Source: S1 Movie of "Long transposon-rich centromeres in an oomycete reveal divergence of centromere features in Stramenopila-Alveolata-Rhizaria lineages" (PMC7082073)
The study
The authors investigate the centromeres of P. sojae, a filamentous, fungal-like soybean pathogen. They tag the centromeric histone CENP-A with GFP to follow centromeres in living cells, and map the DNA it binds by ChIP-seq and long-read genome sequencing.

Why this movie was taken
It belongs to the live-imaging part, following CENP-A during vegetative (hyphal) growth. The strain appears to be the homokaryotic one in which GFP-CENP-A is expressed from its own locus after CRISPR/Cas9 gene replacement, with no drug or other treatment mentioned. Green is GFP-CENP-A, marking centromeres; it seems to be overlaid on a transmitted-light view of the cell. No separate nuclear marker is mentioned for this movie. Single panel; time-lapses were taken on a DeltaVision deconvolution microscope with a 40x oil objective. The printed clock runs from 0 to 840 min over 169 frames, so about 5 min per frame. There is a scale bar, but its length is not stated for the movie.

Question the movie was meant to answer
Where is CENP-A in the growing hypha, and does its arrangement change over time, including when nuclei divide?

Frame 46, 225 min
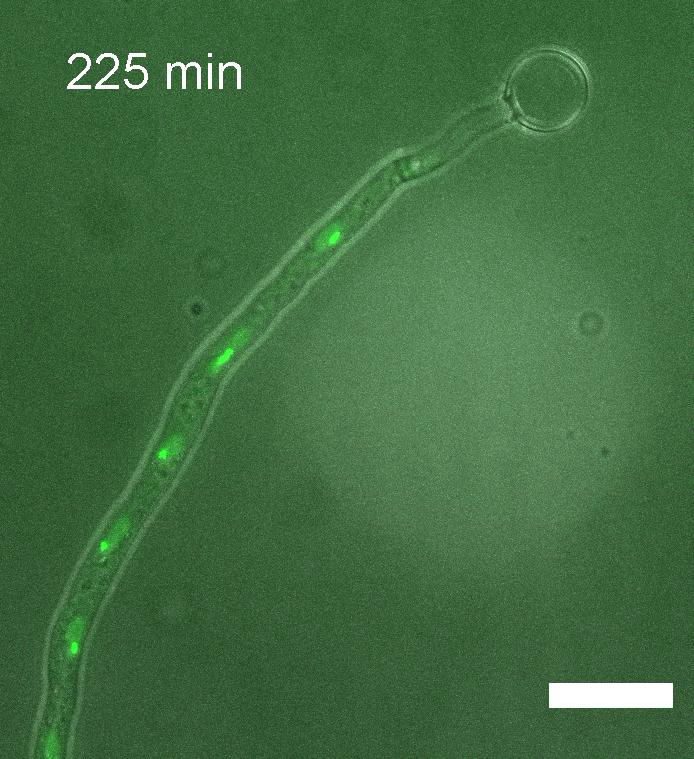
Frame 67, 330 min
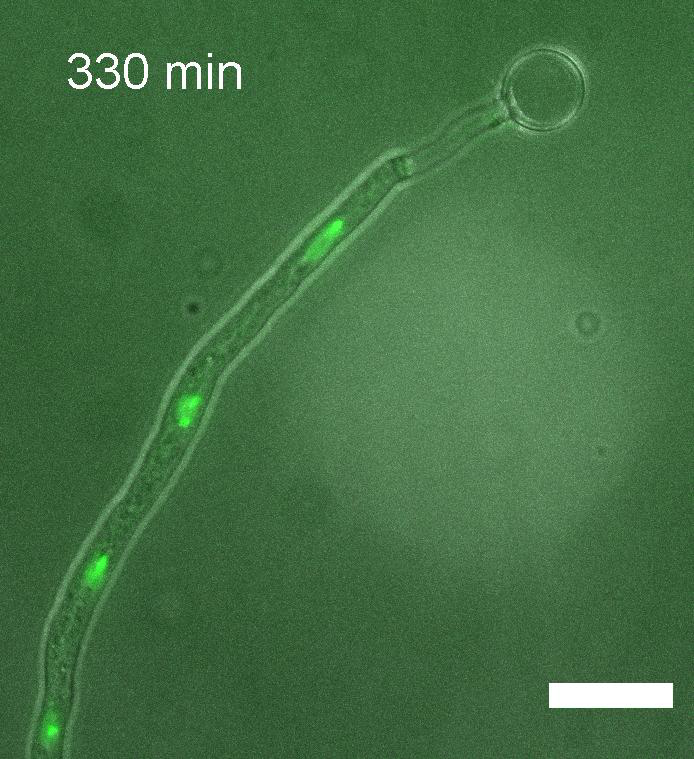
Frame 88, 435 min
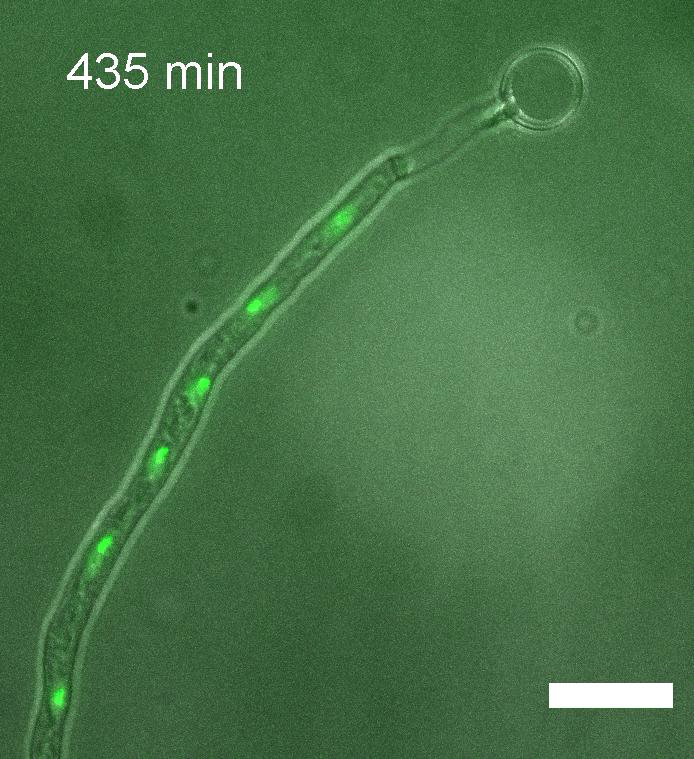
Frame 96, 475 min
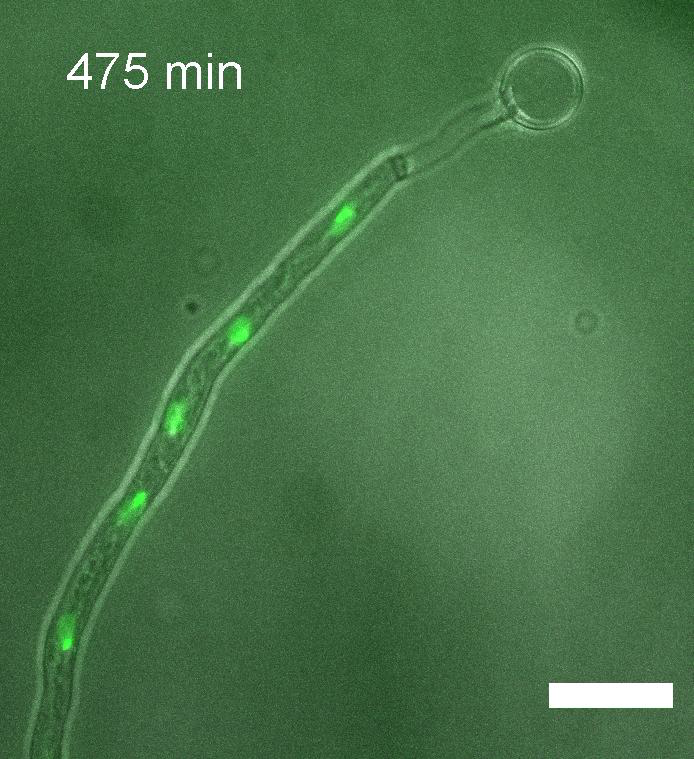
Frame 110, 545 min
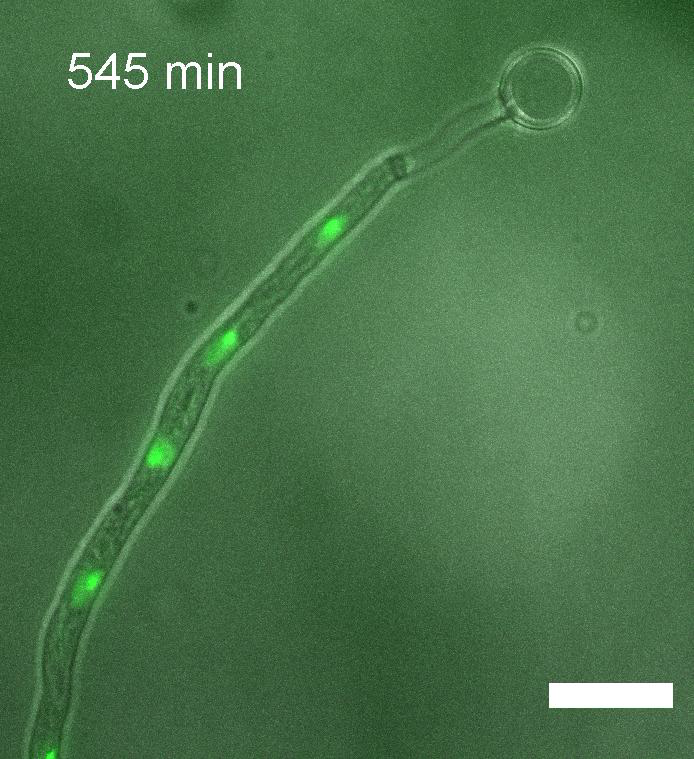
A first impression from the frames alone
The centromere end leads moving nuclei, and the leading end switches when travel reverses. Seen: from about 195 min the haze outlines nuclei well enough to place the GFP-CENP-A cluster. By the notes' tracking, when a nucleus shifts more than about a quarter cyst diameter in 5 min, its cluster ends on the leading side in about 93% of 151 steps. Clear back-and-forth series occur at 295-320, 480-500 and 770-785 min. Known: in P. palmivora, centrin marks the leading tip of stretched, actively moving nuclei (PMC6775453). Inference: in interphase the clustered centromeres are mechanically linked, through the envelope, to the organising centre that motors pull. That would give centromere clustering a role in nuclear traffic. The background asks about arrangement over time and does not mention polarity. Steps within one hypha are not independent, and slow drifts are exceptions (545 min).

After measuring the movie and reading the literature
Clustered centromeres sit at the nucleus's leading end
In one growing Phytophthora hypha, nuclei that shifted clearly between five-minute frames had their bundled centromeres at the front on arrival in 187 of 202 scorable steps, and the bundle was at the opposite end after 50 of 53 reversals; what moves them was not tested.

This rests on one hypha at 5 min sampling, with no second movie and no marker for centrosome, microtubules or motors. Orientation is seen; its cause is untested.

Nuclei here show a dim GFP-CENP-A body with one bright cluster, often near an end. The body is credible as the nucleus: overexpressed GFP-CENP-A haze overlaps H2B-mCherry in S2D Fig, and bright-field texture is smoother under the half away from the cluster than outside.

I straightened the hypha, located nuclei by haze edges rather than the cluster, and linked frames. Of 250 steps above a quarter cyst diameter, 48 had no clear end. In 187 of the other 202 (93%) the cluster arrived in front, in both directions and all four time blocks. Within-frame shuffling gives 71%. The cluster changed ends in 50 of 53 reversals but 3 of 18 continued runs. Synthetic flips shift the measured position by at most about 6 px, and random synthetic motion scores 59%. After subtracting that bias the score is 157/176, with double subtraction 131/154, and in steps without a flip 41/49. So the first reader's observation stands, but the bias-free effect is nearer 84-89%.

Several results limit it. Polarity reports the step just made and does not forecast the next (47/186 agree), so turning happens unseen between frames. The nucleus by the plug is weaker (39/51 at >10 px). The 770-785 min series is a weak example, and a nucleus near 545 min is an exception. Neighbours move together (rho 0.46), and stretching with step size is slight.

Flow alone does not explain polarity. Against neighbours the cluster led in 37/38, or 15/16 under strict linking and 9/9 when neighbours clearly moved. In P. palmivora, flow-carried nuclei have the centrosome behind, stretched active nuclei in front, and benomyl reduces active movement. I therefore favour pulling at the centromere-bearing end (about 60%), with the cluster beneath the centrosome as in Dictyostelium. That is inference by analogy; the cluster may be a passenger, and a role for clustering in nuclear traffic is not shown.

The source paper reports clustering and its persistence through division, not orientation or movement. Searches found no report of centromeres leading moving hyphal nuclei. Since centrosome-led nuclei and centrosome-linked centromeres are known, this is a new case of a known kind.

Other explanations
1. Passive drag by flow with the dense cluster carried in front. For: neighbour rho 0.46; many large moves are shared, as in frames 61-65. Against: 37/38 against neighbours, but only 15/16 under strict linking and 9/9 with clearly moving neighbours, so this test is small; no neighbour effect given own step; flow-carried P. palmivora nuclei have the centrosome behind. About 15%; flow as an added contributor to displacement is likely.

2. The cluster marks displacement from a resting position (tether or spacing), not motion. For: beta 0.16-0.21 for offset; steps alternate. Against: previous step 0.44-0.45; when the two disagree velocity wins 15/19, a small count. About 12%.

3. The cluster is mobile inside the nucleus and turns in response to motion, with no link to the force. For: polarity reports the last step and does not predict the next. Not tested at 5 min. About 8%.

4. Measurement artefact (midpoint bias, saturation, mislinking, smear). For: about 6 px bias; synthetic random score 59%; flip steps score higher than no-flip steps (100/102 v 41/49). Against: survives correction (157/176; 131/154), both-edge scoring (157/168), isolated links (106/115) and thresholds. About 5% for the whole effect; a modest inflation of the headline is likely.

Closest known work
Nearest: PMC6775453 (opened), P. palmivora with nuclear and Centrin2 markers. Same: an eccentric structure at the nuclear periphery leads stretched, active nuclei; rare tumbling on reversal (1.5% of cases); coordinated bidirectional movement; benomyl reduces active movement. Differs: it marks the centrosome; searches for centromere, kinetochore and CENP returned no passage; flow-carried nuclei had centrin at the BACK; no periodic reversal of the mass flow. Left as new: the centromere cluster itself, in P. sojae, at the front in 187/202 large steps and at the opposite end after 50/53 reversals, with or against neighbours.

PMC7082073 (source, opened): same movie; clustering only.
PMC13510849 (passages opened): Dictyostelium review; interphase centromere cluster linked through the envelope (Sun1) to the centrosome. Same linkage as proposed; passages returned do not describe centromeres leading moving nuclei.
PMC6034078 (passages opened): Cryptococcus Sad1, kinetochore clustering and premitotic nuclear migration; mitotic, with unclustered interphase kinetochores.
PMC9616734, PMC5017736, PMC7618776 (search abstracts only): fission yeast centromeres at the spindle pole body; the abstracts do not mention hyphal nuclear traffic.

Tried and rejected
- Stage drift: frames registered on plug and walls.
- Position bias from the cluster: in-place-flip synthetics, both-edge and trailing-edge scoring, explicit subtraction and no-flip steps. It inflates the headline (to 92.6% from about 84-89%) but does not make it.
- Collective motion alone: within-frame permutation reaches 71%.
- Identity swaps: unambiguous links, equal counts and excluded division windows.
- Polarity as a predictor of the next move: rejected, 47/186.
- Strong stretching with speed: only rho 0.15.
- Steps of 5-10 px: not usable, inside the bias.
- Frames before 40: not measured, haze too faint.

